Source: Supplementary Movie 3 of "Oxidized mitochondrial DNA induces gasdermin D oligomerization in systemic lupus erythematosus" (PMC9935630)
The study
The authors use patient samples, cultured neutrophils and mouse lupus models, including two-photon imaging of the kidney in living mice, to study how neutrophils behave and die in lupus and whether the pore-forming protein gasdermin D matters.

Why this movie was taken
It follows labelled cells in a glomerulus of a living, anaesthetised Ms4a3-tdTomato reporter mouse, 7 months after pristane injection to induce lupus-like disease. Red: tdTomato, which marks cells derived from granulocyte-monocyte progenitors, including nearly all neutrophils. Green: Sytox Green, a DNA dye that intact cells exclude. White: Qtracker 655, marking the blood vessels. Both dyes were given intravenously 10 min before imaging. Single merged panel; the opening is a text card. In most experiments of this study, stacks about 20 µm deep (5 µm steps) were taken every 30 s. Scale bar 20 µm; clock at lower right, reading 0:32:08 in the last frame.

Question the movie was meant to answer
Does Sytox Green signal appear in or near tdTomato cells in the glomerulus, and if so, where, in what form and how does it change over time?

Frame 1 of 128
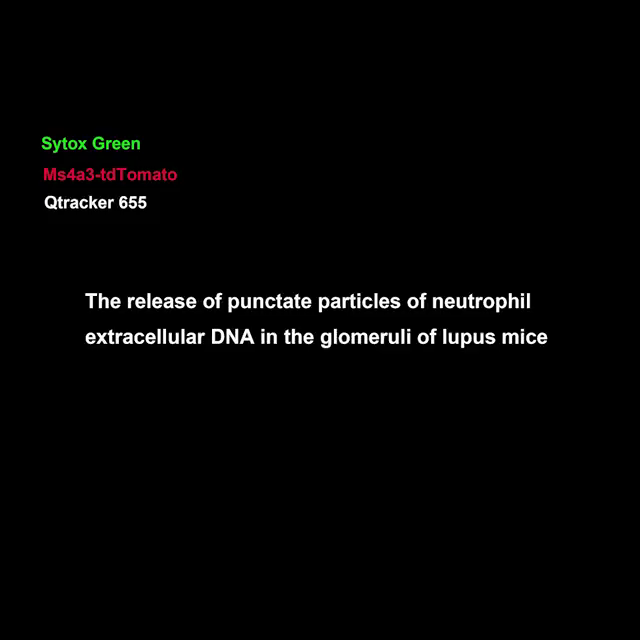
The glomerulus is a tuft of capillary loops whose fenestrated endothelium, basement membrane and podocytes filter plasma into Bowman's space. Neutrophils normally travel through these loops with the blood, and intravital work in other mouse models shows that some pause and crawl along the endothelium even in healthy kidneys. In lupus-like disease, immune complexes deposited in the tuft are known to hold and activate them for longer. An activated neutrophil may die by a lytic route, in which gasdermin D pores or other membrane damage break the barrier and chromatin can escape, feeding autoimmunity to DNA.

Here tdTomato reports granulocyte-monocyte progenitor descent, so it marks nearly all neutrophils but also some monocyte-lineage cells. Qtracker outlines perfused lumens. Sytox Green reports DNA that the dye can reach, either inside a permeabilised cell or outside cells; it does not identify the death pathway or, alone, whose DNA it is.

No tissue is visible yet, so the state of the glomerulus is unknown: this frame is a title card. Its wording, punctate particles of neutrophil extracellular DNA, is the authors' reading. To support it, Sytox puncta should arise at a tdTomato cell and then separate from it, rather than arrive as circulating debris or come from dying resident cells.

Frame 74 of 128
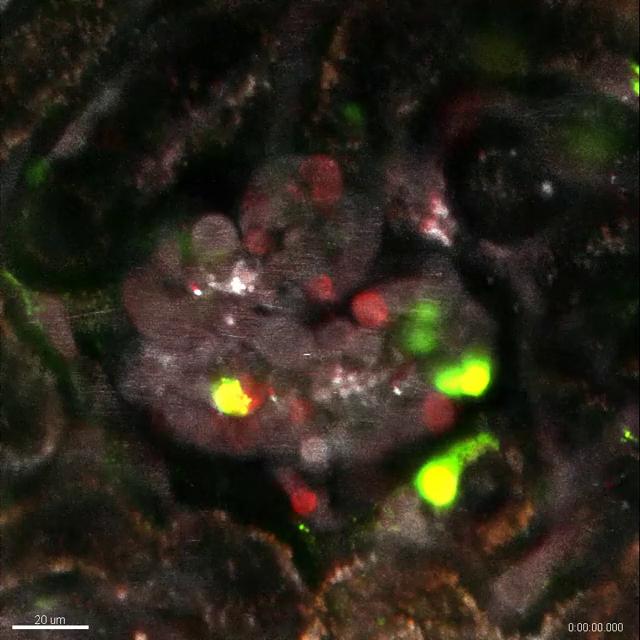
The lupus glomerulus is still perfused and holds several tdTomato cells at time zero, most of them with intact membranes: they sit rounded in or against the Qtracker-filled loops without Sytox signal. The dark Bowman's space shows that the filter still largely keeps Qtracker in the blood.

One cell in the lower tuft differs. Intense Sytox signal with a ragged, granular edge abuts and partly overlaps a tdTomato body, as expected if a neutrophil has lost its membrane barrier and its chromatin is exposed. It was already positive, so its rupture was not seen, and a neutrophil touching another dead cell remains possible.

The smooth, very bright Sytox bodies at the tuft margin and across Bowman's space, one with a tail, could be dying resident cells, perhaps podocytes or capsule epithelium. Their apparent tdTomato overlap may be bleed-through from saturated Sytox, a caution that also applies to the ragged cell's core. Release of puncta cannot be judged from this single time point.

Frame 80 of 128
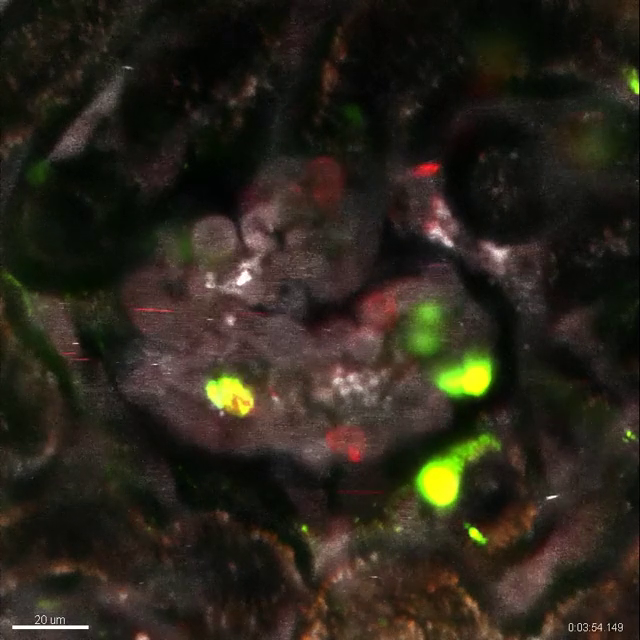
The ragged dying cell is being remodelled within minutes, while the intact tdTomato cells around it keep trafficking. Its Sytox-positive DNA has gone from a compact clump beside a tdTomato body to a longer, more granular mass lying over where that body was, and only patches of tdTomato remain. Probably chromatin is spreading through the collapsing neutrophil as cytoplasmic tdTomato leaks out, although a second neutrophil moving across or away from a dead cell could look similar. No puncta clearly separate from it yet.

The Sytox-negative cells come and go: several leave the tuft, new ones appear in the lower loops, and streaks mark fast passage in flow. One beside the cleft stays but flattens, as an adherent cell would. Many are therefore only pausing.

The smooth Sytox bodies stay put, favouring fixed dead cells. A small Sytox fragment appears outside the tuft at about 2:44 and persists; its source was not seen, so it cannot be assigned to a neutrophil.

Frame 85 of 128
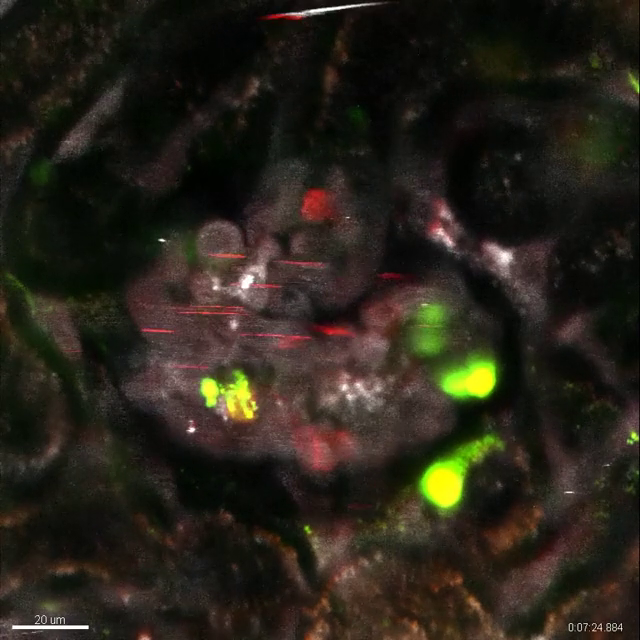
The dying cell in the lower tuft is now breaking up. By 5:51 its Sytox-positive DNA has pulled into a lobe about 6 µm across and a coarser, beaded mass that still overlaps tdTomato. The gap between them widens by 6:14, yet at 7:24 a chain of tiny Sytox dots still spans it. The DNA is therefore being drawn apart before it is cut free, as expected if sticky chromatin stretches while the corpse disintegrates. Both parts stay within a few micrometres of where they were, so they are probably held to the capillary wall and perhaps tugged by flow.

Sytox debris also moves outside the tuft. The small fragment seen since 2:44 breaks into dots at 4:17 and is gone by 5:04, when a string of larger fragments appears along a neighbouring vessel or tubule, then vanishes by 5:51. Such transient material has no visible neutrophil source.

Intact tdTomato cells keep exchanging: one pauses briefly in an upper loop, another arrives by 7:24, and the lower one spreads without taking up Sytox. The smooth Sytox bodies are unchanged.

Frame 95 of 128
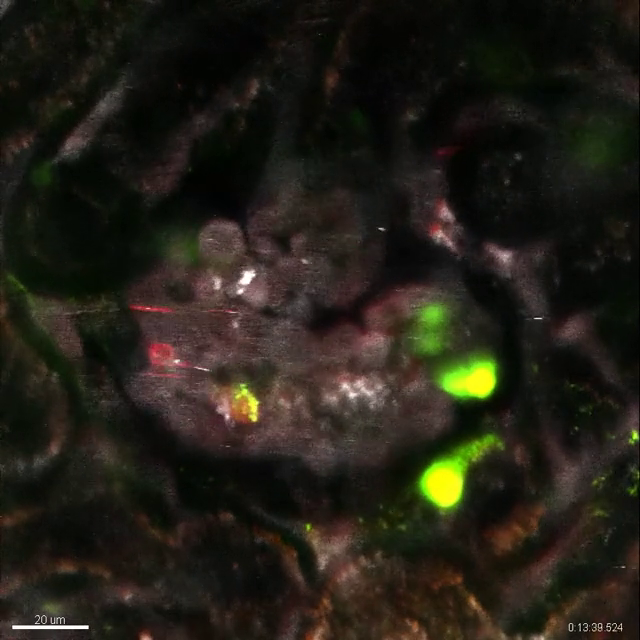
The dying cell sheds a large piece of its DNA and loses much of what remains. By 8:35 the dotted bridge is gone; the freed part rounds into a compact Sytox body about 7 µm across, ends about 5 µm farther out, and vanishes between 12:06 and 12:53. It probably lost its hold on the capillary wall and was carried off in flow, which would put exposed chromatin into the circulation, though movement out of the imaged planes or removal by a phagocyte remains possible.

The anchored mass changes just as much. Between 8:58 and 10:32 its Sytox-positive area halves, from about 73 to 37 µm², while the freed piece does not grow and the smooth Sytox bodies do not dim. Small dots stand off its edge, and what stays is a beaded rim around a round tdTomato body. DNA may be leaving as particles mostly too small to resolve, although a tilting corpse could hide some. For equal Sytox brightness this body gives about twice the tdTomato-channel signal of the smooth bodies, so its tdTomato is not pure bleed-through and has not wholly leaked away; a phagocyte holding the corpse could look similar.

Intact neighbours still pause and leave: the spread lower cell is gone by 10:55, never having taken up Sytox, and a rounded one appears at the tuft's edge by 13:39. Fine Sytox specks begin to collect by the tubules, source unseen.

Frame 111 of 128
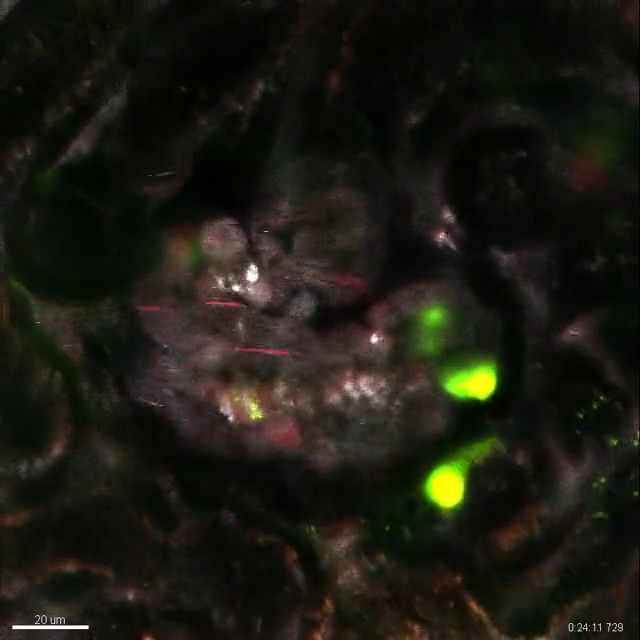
The dead cell's anchored remnant thins slowly without shedding another resolvable piece. Its beaded Sytox signal falls by about 40% between 13:39 and 21:51 while the smooth Sytox bodies hold steady, so some DNA is probably being lost, by nuclease digestion or as dots too small to resolve; a slow tilt of the corpse could contribute. The steeper drop at 23:24 and 24:11 is less telling, because the fixed Sytox bodies and the tubules dim then too. The tdTomato beneath the beads persists, so a membrane-bound body or a phagocyte still seems to hold them. Further tdTomato without Sytox lies along the remnant's flank from about 19:30, and another patch sits over its edge at 23:24 and is gone at 24:11: probably intact cells touching the corpse.

Intact neighbours keep exchanging. The rounded cell at the tuft's edge stays until at least 19:54, then leaves; others pause beside the remnant without becoming Sytox-positive, so exposed DNA does not visibly trigger death nearby. Outside the tuft, a tdTomato cell that had been still elongates after 19:54 and moves about 20 µm in 3.5 min, consistent with crawling in a peritubular capillary.

A row of Sytox specks appears among the tubules by 14:03 and most stay in place, whereas another patch is seen only around 20:49; neither has a visible source.

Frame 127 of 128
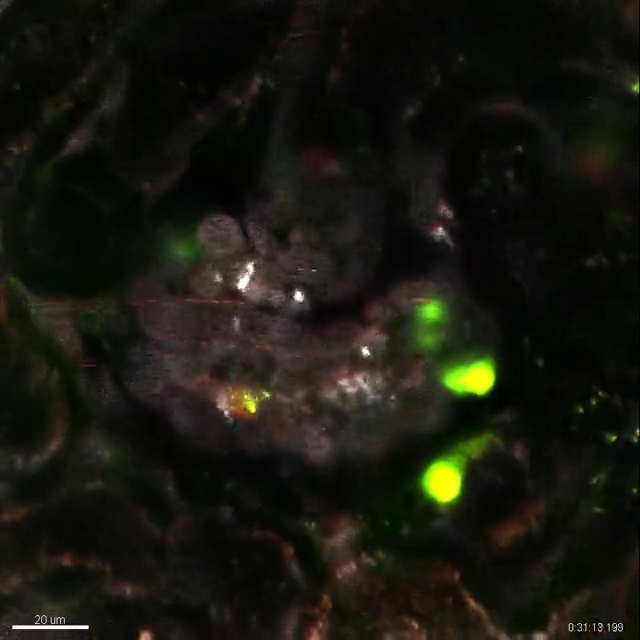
The dead cell's remnant briefly stretches, then draws together. At 24:35 its Sytox-positive specks reach farther along the loop; by 25:21 a tdTomato body carrying a Sytox speck stands off one end, so the whole spans about 14 µm instead of 8. It shortens to about 9 µm by 27:42 and is a compact clump by 28:53. The file replays 23:24 to 26:08 once, so this is a single stretch. Flow could be tugging membrane-bound debris still tied to the capillary wall by DNA; an intact tdTomato cell or a phagocyte pulling on the corpse would also fit, the more so as a Sytox-negative tdTomato patch lay at this spot at 23:24. In other kidney work monocytes take up debris inside capillaries [PMC3898614].

The Sytox signal is back near its 21:51 level from 24:35, so the deepest dimming at 24:11 was probably imaging, while the slower loss before it still stands. By 30:49 a few specks lie at the clump's edge, up to about 5 µm out; no further release into the blood is visible.

Intact tdTomato cells keep taking turns beside this DNA: a rounded one until 26:32, then differently placed or elongated ones until 28:53, none at 29:15, and a rounded one again at 30:02. None takes up Sytox. Another appears just beyond the tuft's upper lobe by 28:53. Several of the Sytox specks by the tubules still hold their places, so part of that debris is fixed rather than passing.

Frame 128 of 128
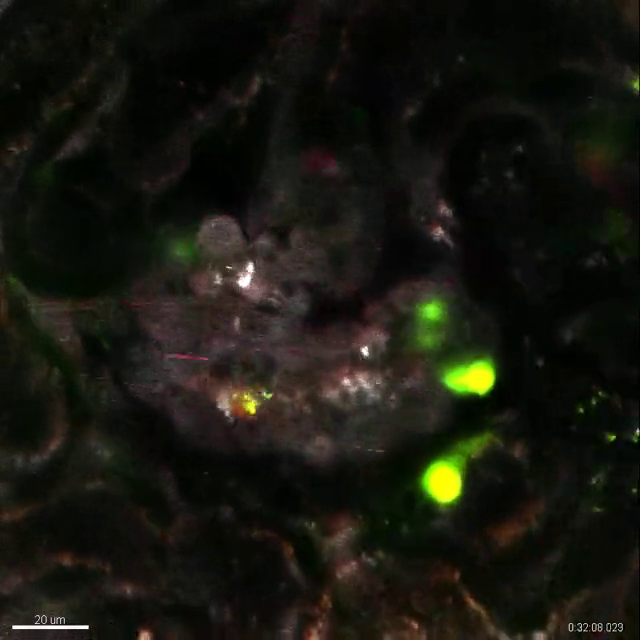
The dead cell's remnant is stable over this last interval of under a minute. Its granular Sytox-positive DNA still overlaps tdTomato, and the specks at its edge hold their places, so they are probably tethered to the corpse or the capillary wall rather than being washed away. Blood still flows past: a thin tdTomato streak in the tuft fits a cell crossing quickly during the scan. The tdTomato cell above the tuft stays put and Sytox-negative, and the smooth Sytox bodies are unchanged.

Over the whole movie, one tdTomato-associated corpse carried ragged, punctate DNA, lost one large piece and, around the same time, about half of the Sytox-positive area of the part left behind, then kept a beaded remnant to the end, while none of the intact tdTomato cells I could follow became Sytox-positive. This supports local exposure and shedding of DNA, probably from a neutrophil, but its rupture was never seen, a phagocyte holding debris is not excluded, and nothing here tests gasdermin D.

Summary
Glomerular capillary loops carry blood past a leaky but selective filter, and leukocytes can pause on their walls. Throughout this movie the lupus tuft stayed perfused, while Sytox-negative tdTomato cells arrived, paused for minutes and left, or streaked past in flow. One tdTomato-associated cell in the lower tuft had exposed DNA from time zero. By 3:54 its Sytox-positive DNA was a granular mass overlapping tdTomato. A lobe drew apart from 5:51, still bridged by dots at 7:24, was free by 8:35, rounded to about 7 µm and vanished between 12:06 and 12:53, probably carried off in blood. The anchored mass lost half its Sytox-positive area between 8:58 and 10:32, leaving beads around a round tdTomato body. The remnant dimmed slowly by another 40% up to 21:51, while fixed Sytox bodies held steady; the extra dip at 24:11 was probably imaging. It stretched to about 14 µm at 25:21, drew together by 28:53, and kept specks at its edge to the end. Smooth Sytox-bright bodies at and beyond the tuft margin persisted, probably fixed dead cells.

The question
Partly. Sytox signal does appear with a tdTomato cell in the glomerulus, as ragged, beaded DNA overlapping and beside one body (frames 74, 80, 95 and 128). It changed from a compact mass to two parts joined by dots (frame 85), then to separate pieces (frames 87 to 93), then to a beaded remnant with edge puncta in the last frame. The clearest release is one large piece; the rapid loss from the anchored mass, with a few dots at its edge, would fit release of small particles, but most were not resolved and tilt is possible. The cell's rupture preceded the movie, the piece's departure was not caught, and a tdTomato-positive phagocyte or monocyte-lineage cell holding debris remains possible. Sytox shows accessible DNA, not gasdermin D action, and one cell cannot give a frequency.

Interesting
First, a Qtracker-bright clump lies directly beside the remnant, visible at the DNA's edge from about 2:44 and exposed as the DNA draws back. Plasma could be stagnating there, as in a small thrombus, or a phagocyte could have taken up the tracer. Similar bright granules sit elsewhere in this tuft and in the lupus glomerulus of Supplementary Movie 4, away from any obvious Sytox-positive corpse, so general tracer uptake is at least as likely as a local clot. Platelet, fibrin and macrophage labels would distinguish these.

Second, fine Sytox specks by the tubules build up from about 9:45, a row joins them at 14:03, and several hold their places to the end. They could be DNA debris trapped in vessels or tubules or taken up by tubule cells; their source is unknown, and no path from the dead cell was seen. Intravenous DNase, plus lumen and histone labels, would test this.

Third, a smooth Sytox body with a tail sits across Bowman's space from the tuft for the whole movie. It could be a dead podocyte or capsule cell, implying injury beyond neutrophils. Smooth, stationary Sytox bodies also lie outside the tuft in Supplementary Movies 4 and 5, so they are not special to this field and could even reflect the imaging preparation. My confidence is low; podocyte and parietal lineage reporters, with healthy controls, would test it.

